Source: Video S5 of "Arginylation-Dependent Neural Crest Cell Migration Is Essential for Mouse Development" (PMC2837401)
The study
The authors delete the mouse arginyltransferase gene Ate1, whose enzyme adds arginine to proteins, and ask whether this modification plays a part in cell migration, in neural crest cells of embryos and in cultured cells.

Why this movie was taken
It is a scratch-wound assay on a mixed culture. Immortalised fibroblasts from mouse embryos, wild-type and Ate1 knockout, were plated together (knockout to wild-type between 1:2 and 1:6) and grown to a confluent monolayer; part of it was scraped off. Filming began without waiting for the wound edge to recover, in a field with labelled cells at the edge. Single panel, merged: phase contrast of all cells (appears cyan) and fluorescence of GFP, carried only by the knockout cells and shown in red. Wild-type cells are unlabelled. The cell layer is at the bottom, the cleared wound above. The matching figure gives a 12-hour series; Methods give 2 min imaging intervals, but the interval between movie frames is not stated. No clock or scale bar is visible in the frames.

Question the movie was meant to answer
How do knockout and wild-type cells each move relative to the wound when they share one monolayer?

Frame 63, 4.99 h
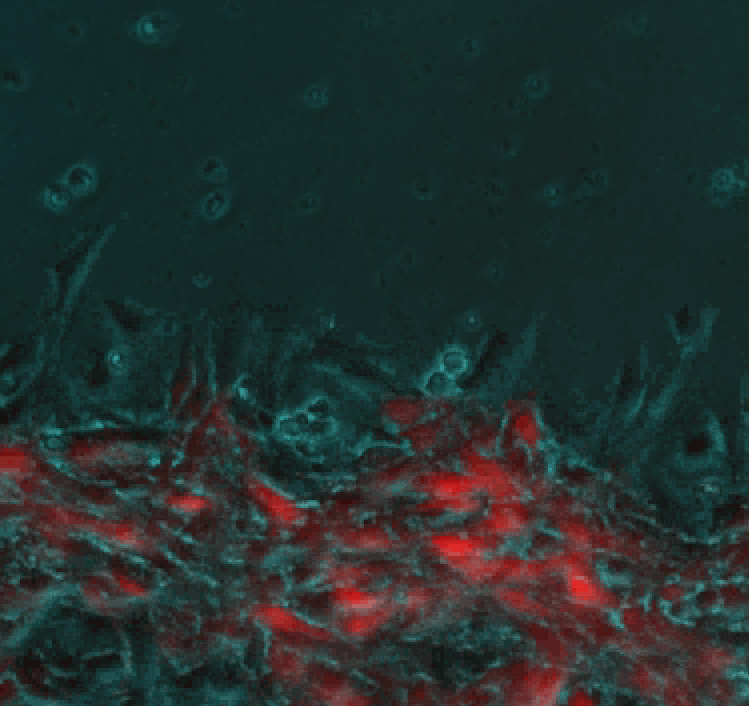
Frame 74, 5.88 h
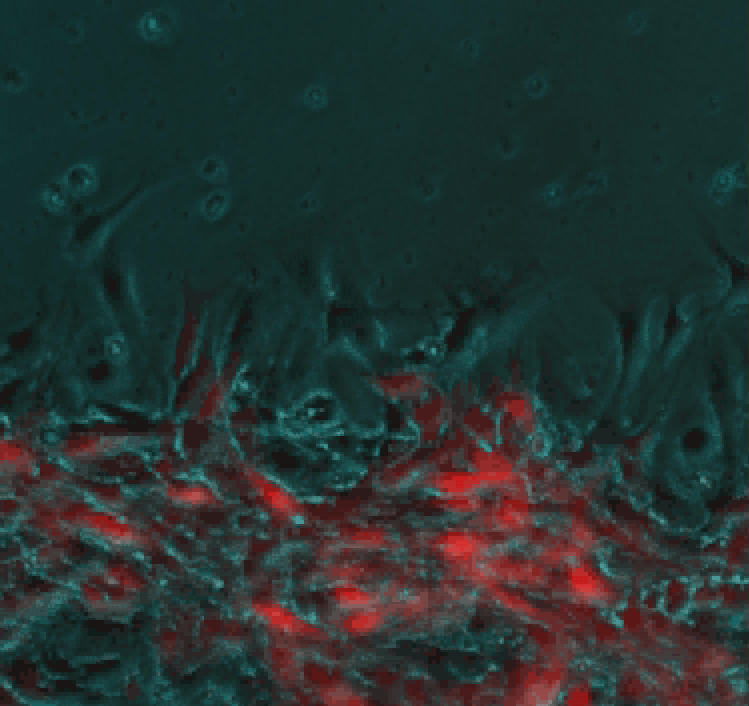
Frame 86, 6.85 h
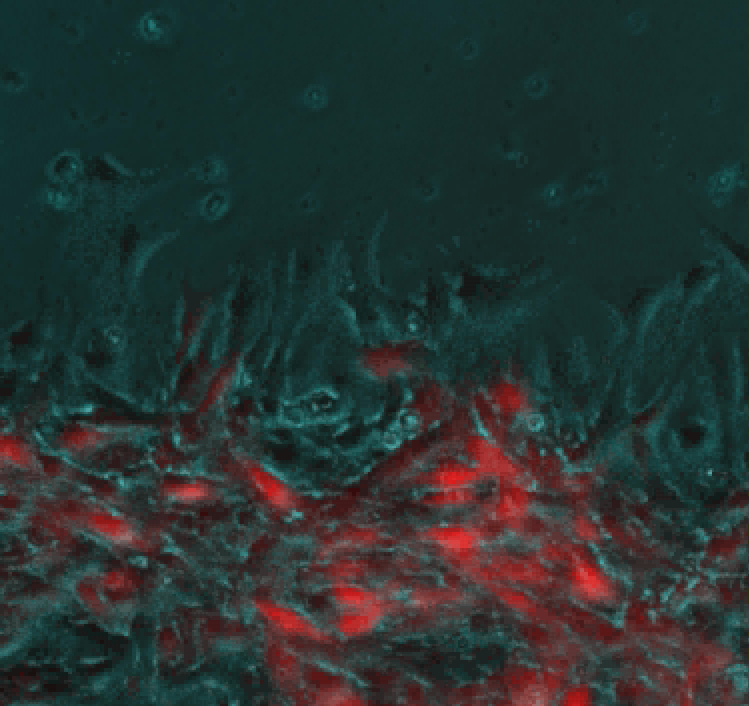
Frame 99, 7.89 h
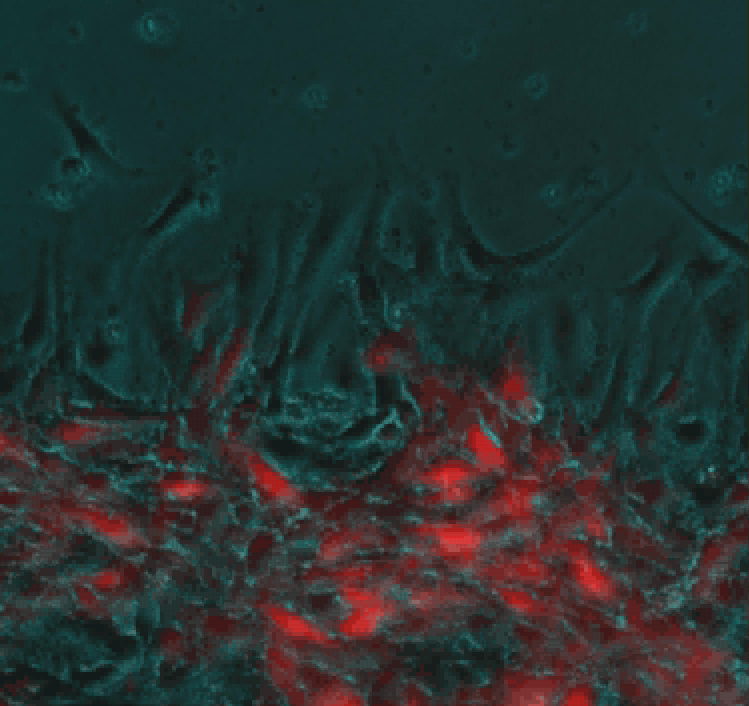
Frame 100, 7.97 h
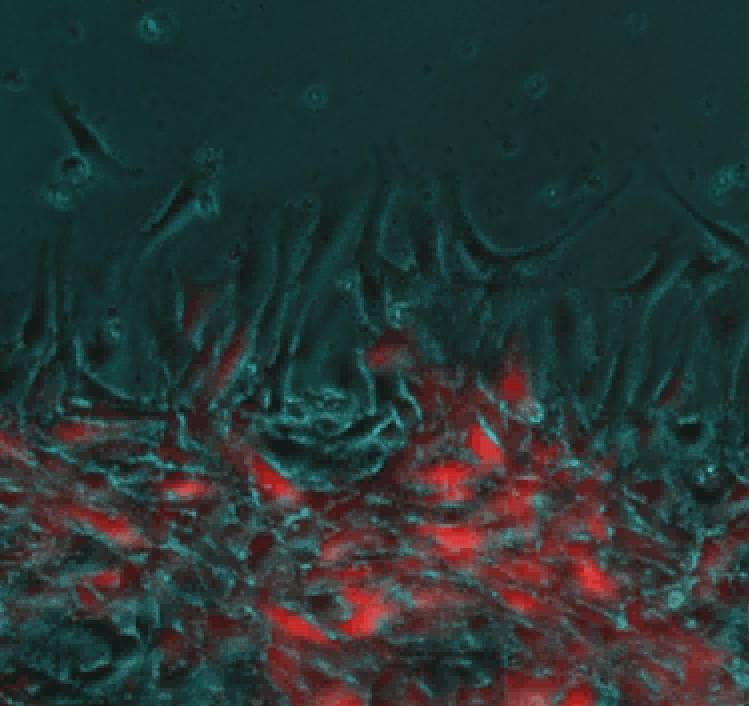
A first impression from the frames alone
Knockout cells at the edge advance, then nearly stop, while orientation persists. Seen: the slender pair, the upright cell and the dim middle cell move their bodies forward up to about 6-7 h. They then hold nearly the same place to 12 h, with tips still toward the wound. Several unlabelled cells go on gaining ground. Inference: without Ate1, starting and aiming a step may be spared while repeated protrusion, traction or rear release is not. A defect present throughout should instead give a slow but constant rate. The background says nothing about when a defect should appear. Crowding by unlabelled cells, which pass in front at about the same time, is an equally available cause.

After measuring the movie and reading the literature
Mutant cells slow late, but so do neighbours
In one wound movie, cells lacking the arginine-adding enzyme slow down late, but the unmarked (mostly normal) cells around them slow by a similar amount at the same time, so this movie gives no evidence that the slowdown comes from the missing gene.

The decisive experiments, a GFP-only wild-type mixture and Ate1 rescue, are not among the movies, and there is only one co-culture film. What follows holds for that one field.

The first reader saw knockout fibroblasts at the wound edge advance and then almost stop, and suggested that loss of Ate1 spares starting a step but not repeating it.

The slowdown is real. Of four red cells followed to frame 145, three come near standstill (for example 29 to 1.2 px/h in the upright cell) and one moves again. It is a gradual decline, with near-standstill after about 9.6 h rather than 6-7 h. Steady orientation toward the wound is clear in one of three measured cells.

The missing comparison was with unlabelled cells in the same rows. Keyframe to keyframe, red and unlabelled regions move at 10.8 and 10.6 px/h (frames 73-97), 7.2 and 6.4 (97-121), then 2.4 and 2.6 (121-145), with overlapping intervals. Among points moving at frame 73, 57 of 71 unlabelled and 5 of 6 red fall below half speed. Even the flank leaders are not a clean contrast: two of three slow three- to fourfold with open dish ahead, and one does not.

Several measurements cut against a simple reading. Red is faster early and briefly slower later in the finer flow map. Unlabelled patches far from red tend to stay faster at the end, 3.8 against 1.9 px/h, although the intervals overlap. In the knockout-only film the sheet does not stall, yet two of about three leaders advance and then slow with space ahead. Wild-type cells alone speed up, and fibroblast scratch closure is reported as steady over 12 h, so crowding is not an automatic explanation. Slowing leaders and falling frame differences leave room for a light, culture or frame-interval effect.

I commit to a shared slowdown at about 75%. Its cause is untested: density was not measured, and some unlabelled cells may be dim knockouts. The film therefore gives no evidence for a knockout-specific stall but does not exclude one.

The paper reports lag, overtaking, 'riding', weak adhesions at the edge and short stretches at wild-type speed, but plots only mean speeds. The nearest opened work is slowing with density in MDCK sheets (PMC5990758). What is left as new is small: both labels slow together in one film.

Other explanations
1. Knockout-specific failure to sustain protrusion, traction or rear release (about 15%). For: 2 of about 3 knockout leaders in S4 slow with space ahead; over 5-fold fewer paxillin adhesions; the paper's short stretches at wild-type speed; red starts faster and is briefly slower than unlabelled. Against: unlabelled same-row cells slow too; S4 sheet has no stall.
2. Wild-type cells passing in front stop knockout cells only (about 10%). For: red cells end behind the front. Against: unlabelled texture is already ahead at frame 49 when red cells move at 18-29 px/h (noisy front measure); unlabelled cells slow too.
3. Whole-field effect: light, culture or a changed frame interval (about 25%, within the shared class). For: mean frame difference falls late, about 1.5 to 0.9; 2 of 3 leaders slow with space ahead. Against: R1 is as fast at the end as at frames 73-97 (20 vs 21). S3 and S4 had no fluorescence channel, so they do not control for light.
4. Slow knockout patches holding back nearby unlabelled cells (about 10%). For: last-window speed rises with distance from red, 1.9, 2.5, 3.8. Against: intervals overlap and far cells also fall from 12.7 to 3.8.
5. Codec freezing: keyframes alone show the same decline; under 5%.

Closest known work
Nearest: PMC5990758 (opened): in MDCK sheets mean speed falls with cell density irrespective of distance to the front, and division causes jamming and slowing. Same: cells in a spreading sheet slow over time. Differs: epithelial cells on strips, density measured; here fibroblasts, density unmeasured.
PMC2837401 (opened, source): lag, overtaking, weak adhesions, short stretches at wild-type speed; no time course.
PMC7991799 (opened): scratch closure nearly constant over 12 h in 3T3 and primary fibroblasts, slowing in A549, HT1080, HaCaT; speaks against an expected fibroblast slowdown, edge only.
PMC2767504, PMC5664975: abstracts only.
Left as new: only that labelled knockout and unlabelled cells slow together in this one film.

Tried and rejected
My first draft leaned on leaders continuing to move as support for follower crowding; leader centroids show 2 of 3 slowing 3-4 fold, so that cause is now only a guess. Texture front is noisy from debris. First flow script failed, rerun. Left slender cell not followed past frame 97. Segmentation angles unreliable for the upright and dim cells. S4 leader tracks are by eye; S5 leaders use by-eye seeds. Codec freezing and drift tested. Frame interval could not be checked. No conversion to microns.

